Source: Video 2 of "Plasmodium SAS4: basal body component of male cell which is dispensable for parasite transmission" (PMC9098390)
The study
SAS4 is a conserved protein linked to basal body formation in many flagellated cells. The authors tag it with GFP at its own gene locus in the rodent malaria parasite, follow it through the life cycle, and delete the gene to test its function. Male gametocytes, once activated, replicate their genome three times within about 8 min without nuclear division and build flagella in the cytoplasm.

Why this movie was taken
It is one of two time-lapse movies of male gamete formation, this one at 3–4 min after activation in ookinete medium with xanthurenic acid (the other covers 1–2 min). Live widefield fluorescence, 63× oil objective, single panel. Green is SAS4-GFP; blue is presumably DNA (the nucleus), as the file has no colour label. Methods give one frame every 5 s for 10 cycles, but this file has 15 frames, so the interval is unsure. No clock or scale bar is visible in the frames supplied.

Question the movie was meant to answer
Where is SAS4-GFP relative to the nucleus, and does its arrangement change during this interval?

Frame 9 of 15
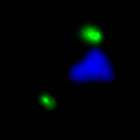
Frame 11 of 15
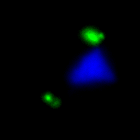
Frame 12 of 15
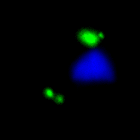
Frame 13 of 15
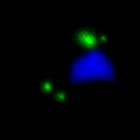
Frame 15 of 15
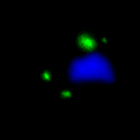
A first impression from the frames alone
Spreading of the two foci reverses abruptly as the dimmer focus divides, and the DNA tip sinks with the brighter focus. Seen: the foci separate gradually to about frame 10. Between frames 10 and 11 the sign flips, and by frame 15 they are back near their starting separation, having closed faster than they opened. The brighter focus and the DNA tip beneath it sink together while the base of the DNA mass hardly moves, so the DNA mass becomes shorter. The reversal begins as lobes appear in the dimmer focus. Inference: the first spindle may shorten or disassemble and release a stretched nucleus just as the second round starts. A pure tilt large enough to shorten the line by about a third should also shift the DNA base and throw the outer sites strongly out of focus, yet the new sites look crisp in frame 15. Tilt is therefore weakened, not excluded. Spindle turnover between rounds is expected, but visible recoil of the outer basal body groups is not in the background.

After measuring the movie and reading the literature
Malaria basal-body groups approach again as they split
In the one malaria male-gamete precursor filmed at this stage, two groups of flagellum-base protein appear to drift apart to about 4.8 µm, then turn round and come back to about 3.1 µm as they begin to divide; a single flat view cannot show what moves them or how much is motion in depth.

What cannot be tested comes first. This is 1 reversal in 1 of 1 cell, seen in a single view, with no spindle or envelope marker and an unsafe frame interval. The cause is untested; the motion is seen.

In a male malaria gametocyte, SAS4 marks the basal bodies that will template eight flagella. The source paper describes groups that move to opposite sides of the nucleus and split again. In this cell they also come back. The two groups separate from 50 to 82 px over frames 1-10, slowing as they go, then reverse in one step and return to 52 px by frame 15, about 2.9 to 4.8 to 3.1 µm. The turning step is about twenty times the tracking scatter. Both lower daughters approach, and the upper group supplies about a third of the closure. The turn coincides with the lower daughters starting to part, though that focus was two-lobed several frames before.

Several measurements go against the first reader. The DNA tip sinks through the whole movie, including frames 1-9 when the upper focus rises. DNA height falls while the foci separate, the opposite of a nucleus stretched between them, and falls faster after the turn at constant projected area.

Is it depth? A rigid tilt would need about 50 degrees and 3.7 µm of height difference. The lower lobes and the upper bud stay compact, which excludes gross defocus. But a control showed that display clipping hides mild blur, and the angle subtended at the DNA opens and closes, so sliding round a curved nucleus could supply part of the change.

Timing is unsafe. Fig 1D stills match movie frames 6, 4, 10, 11, 12, 13, 15, labelled at even 10 s steps. The first two contradict the movie order. Direction and order from frame 10 agree in both; speeds should not be used.

The only other movie never reaches a second split. Figs 2, 3 and S2 show static cells without this motion. Fig 1D prints the approach without comment.

Related papers describe the nuclear bridge collapsing onto each pole. The nearest, on NEK1, says the two outer foci stayed stationary once at opposite sides. That argues against recoil as usual behaviour. What is left as new is a modest, single-cell, unreported return of the outer foci at the second split. 3D imaging of SAS4 with EB1 in many cells would settle whether it is real approach and what drives it.

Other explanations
1. Rolling of the nucleus, or sliding of basal bodies around it in three dimensions, so that much of the change is projection (about 33%). For: single view; foci swing out and back in angle; frame 1 has a broad lower spot (sigma 3.5/4.0 px) and soft DNA edge, so part of the opening may be projection too; mild defocus is invisible to my test. Against: gross defocus is absent in lower lobes and upper bud; the rigid version needs 3.7 µm of depth.
2. Frame order or interval problem (about 12%). For: matched by focus geometry, Fig 1D stills correspond to frames 6, 4, 10, 11, 12, 13, 15, labelled 0, 10, ... 60 s; the first two are in the opposite order to the movie, and adjacent movie frames 10-13 are labelled 10 s apart though Methods say 5 s for 10 cycles. Against: an interval change cannot reverse direction; movie order gives smooth tracks and progressive lobe separation; figure and movie agree on order from frame 10.
3. Stage jolt or refocus at frame 11 (under 5%). For: frame 11 blue outlier and 2 px base dip. Against: foci move in different directions; closure continues in frames 12-15.
4. Daughters parting along an arc pull their midpoint inward. Against (estimate): a 27 px chord on a nucleus-sized circle gives a few px, against 19 px seen.

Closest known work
Nearest: PMC11414920 (opened; NEK1, an MTOC marker, same organism, stage and live imaging). States that after reaching opposite sides of the nucleus the two foci 'remained stationary' while the NDC80 bridge split and retracted toward them. Same: timing and geometry. Differs: here the outer foci do not stay still. It speaks against recoil as the norm. Left as new: inward motion of the outer foci at the second split, in one cell.
PMC7340582 (opened; NDC80): bridge halves contract to two foci by 3 min; process repeats. Spindle contraction onto each pole is known; poles approaching each other is not in the passages read.
PMC10499817 (opened; ARK2/EB1): bridge 'collapsed' into two points that extend again. Same difference.
PMC7591757 (opened; kinesin-5): same contraction.
PMC12092005 (opened; SUN1-ALLAN): nuclear elongation as basal bodies go to opposite poles; no return in passages read.
PMC8789139 (opened): basal bodies linked to nuclear poles through three mitoses; fixed cells.
PMC6696982 (opened; kinesin-8B): tetrads move apart in 50 s movies; no return described.
PMC12222016 (opened; Arp2/3): passages not relevant. I read keyword passages, not whole papers, and could not open their movies.

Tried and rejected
Midpoint or identity artefact: rejected, both daughters approach. Tracking noise: rejected (0.32 px against a 6.4 px step). Duplicated or blended frames: no frame fits as a copy or blend of its neighbours. DNA shortening as a threshold artefact: rejected, same trend at four thresholds. Pure rigid tilt: disfavoured, not excluded; the sharpness control shows my fit detects blur of 4-6 px but misses 2 px under display-like clipping. Tip-focus coupling: fails in frames 1-9. Nucleus stretched as foci separate: came out against, DNA height falls while separation grows. Speed comparison: unusable, figure labels and movie order conflict. Video 1 as a repeat: does not reach the second split.

